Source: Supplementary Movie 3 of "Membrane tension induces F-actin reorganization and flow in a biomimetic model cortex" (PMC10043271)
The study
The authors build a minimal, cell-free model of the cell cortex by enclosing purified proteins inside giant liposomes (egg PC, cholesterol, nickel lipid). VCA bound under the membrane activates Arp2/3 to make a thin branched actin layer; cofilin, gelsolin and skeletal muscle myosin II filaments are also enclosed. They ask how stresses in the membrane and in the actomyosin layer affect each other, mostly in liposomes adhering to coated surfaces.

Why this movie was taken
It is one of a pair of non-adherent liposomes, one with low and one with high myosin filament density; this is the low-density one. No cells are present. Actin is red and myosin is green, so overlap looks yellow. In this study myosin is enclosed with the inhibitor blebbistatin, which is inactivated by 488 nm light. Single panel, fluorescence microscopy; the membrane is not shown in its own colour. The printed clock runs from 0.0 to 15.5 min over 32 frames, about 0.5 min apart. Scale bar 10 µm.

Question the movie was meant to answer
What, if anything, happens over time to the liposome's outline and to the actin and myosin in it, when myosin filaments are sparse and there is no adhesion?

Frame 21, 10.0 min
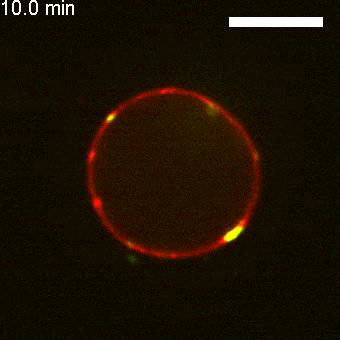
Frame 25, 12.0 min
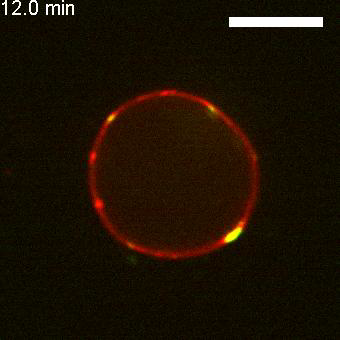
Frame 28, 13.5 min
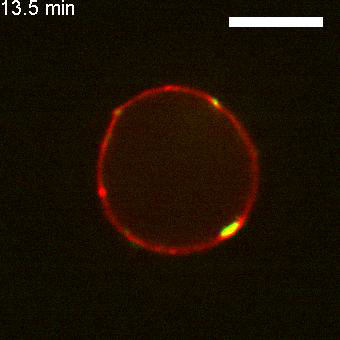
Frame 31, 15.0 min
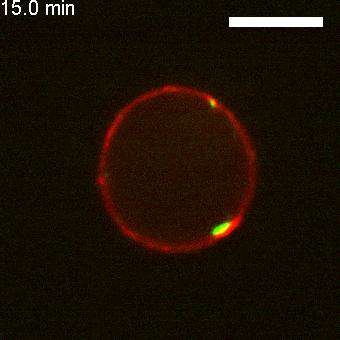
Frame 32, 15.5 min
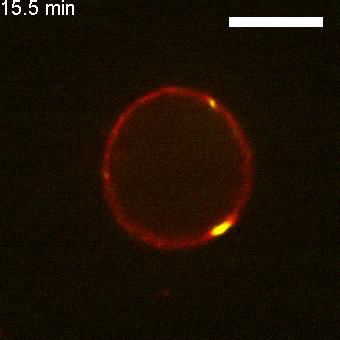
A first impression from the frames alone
Two actin patches appear to slide together toward the small myosin cluster while the rest of the shell stays put. Seen: between 13.0 and 13.5 min the lower actin patch moves roughly 1.4 µm along the rim, and by 15.5 min about 3 µm in total, with decreasing speed. The large myosin cluster and the actin patch at the top of the rim move much less. The notes say the upper actin patch disappears. However, a faint spot carrying actin and myosin is visible at 14.0-14.5 min about 5 µm from the lower patch, close to the earlier spacing of the two patches. If it is the same patch, this flank moved as a unit and its distance to the small cluster fell from a little over 4 µm to roughly 2.5 µm (by-eye estimates). Inference: this would be local cortical flow or slip along the fluid membrane, fast at first and then relaxing, and not rotation of the whole shell. In-plane rotation alone would also move the large cluster. Rotation out of plane remains possible.

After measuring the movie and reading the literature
One flank of an artificial cortex shortens alone
In one cell-free liposome lined with actin and sparse myosin, a jerk at about 13 minutes was followed by two minutes in which one 16 µm stretch of the visible actin ring lost about 3 µm with slowing speed, while the rest of the ring kept its length within about half a micrometre.

What is missing comes first. The cause of this movement cannot be tested here: there is one optical plane, no membrane label and no myosin-inactive control, and none of the three other movies opened could repeat the measurement. What follows is one event in one liposome.

The liposome is lined by a thin Arp2/3 actin layer with a few bright landmarks, so its shell can be followed piece by piece. I traced the outline in every frame and measured distances between landmarks along the rim.

From 6.5 to 12.5 min the left-hand distances are steady to about 0.05 µm per frame. At 13.0 min the liposome jerks: the green exposure finds the big cluster half a micrometre from its red position. From then to 15.0 min the rim between the lower actin patch and the top actin patch shortens from 16.2 to 13.2 µm, in steps of 1.13, 0.83, 0.55 and 0.42 µm. This one arc accounts for the whole 2.5 µm loss of perimeter; the right side changes by 0.04 µm and the bottom arc grows by about 0.5. Uniform shrinkage would have given 0.8 µm here.

The first reader was right about the motion, its size and its slowing. But the patch does not slide past a stationary shell. The lower shell, big cluster included, closes on the upper shell, and the flank beside the small myosin cluster takes up the difference. Whether the upper patch survives is undecided: the later spot has the right spacing but carries myosin that the patch lacked.

I infer a local contraction. The DIC outline is flattened at this flank. Much counts against certainty. Actin does not concentrate: total red in the flank falls 38%, and the lower patch and small cluster dim, so material may be leaving the plane. Rigid rotation of a sphere fits poorly by 15.0 min but is not excluded for the first step. Of three jerks, only this one is followed by clean shortening of this arc; the 6.0 min jerk is not, and after the 15.0 min jerk the ring is out of focus and loses length mostly elsewhere.

The paper already shows this liposome in Supplementary Fig 4, with an arrow here at 13.5 min, the words 'contractile events in proximity to myosin thick filaments', and strain-rate dips close to the jerks. It does not resolve where along the shell the strain sits. Directed flows and local contractions are known in related minimal cortices. This is a refinement of a reported event, not a new phenomenon. Fast z-stacks with photobleached marks would decide.

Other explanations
1. Out-of-plane tilt or roll, or a local fold, bringing different material into the section (about 0.35). For: P1 dims, S fades, a new myosin spot appears, the whole liposome jolts, the flank loses 38% of its red. Against: first-order rigid rotation of a sphere, three parameters on eight landmarks, leaves 3.0-3.9 degrees rms by frame 31 against 0.35-0.5 in short quiet intervals. But at frame 28 the misfit is only 0.95 degrees, no worse than 0.91 for frames 13-26, so the first and largest step does not exclude it; a non-spherical body was not tested.
2. Passive deflation through a weak place with no motor action at this moment (about 0.15): no myosin-free or blebbistatin-kept version of this movie exists.
3. In-plane rotation: rejected; U, T and the right arc do not rotate with P1.
4. Whole-liposome drift: about 0.5 µm of P1's image displacement, none of the arc change.
5. Uniform shrinkage or focal drift up a sphere: predicts 0.76 µm, measured 2.98.
6. Bleaching, saturation, repeated frames: no sudden mean change at the event.

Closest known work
Nearest: PMC10043271 (source, opened), Supp Fig 4: same liposome and same contractile event; gives only whole-area strain. Left as new: where along the ring the shortening sits in one event, and its roughly 1.5 min decay.
PMC11236970 (opened at passages): same laboratory; polarised cortical actin flow, 13.3 µm/min, in about 12% of mixed Arp2/3-mDia1 liposomes; Arp2/3-only cortex called no-slip with little deformation. Differs: here Arp2/3 with cofilin and gelsolin, about 1-2 µm/min, one event, with shrinkage.
PMC7349012 (opened at passages): local contractions and directed cluster motion on minimal cortices in emulsion droplets, with kymographs along a path.
PMC12139798 (opened at passages): actomyosin liposomes, polarised contraction and blebs; passages read do not describe one arc closing.
PMC5007339 (abstract only): light-activated 2D networks, non-uniform stress.

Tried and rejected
Landmark fits in the image: rigid, similarity and affine leave 1.0-1.4 µm at P1 and S by frame 31 against about 0.1 in frames 24-26. First-order 3D rotation of a sphere: poor by frame 31, not decisive at frame 28. Actin build-up in the closing flank: looked for, absent. S as reference: dropped for T, since S's red and green positions disagree at frame 27 and it fades. P2: ambiguous. Frame 32: defocused; its perimeter loss is mostly outside P1-T. The idea that arcs take turns (right flank first: U-B -2.5 of -3.0 µm in frames 13-26) was dropped from the claim because U was coming into focus then. Angles about the centroid exaggerate motion because the centroid jumps, so arc lengths were used. Tracking of the lowest spots is unstable in frames 1-12.

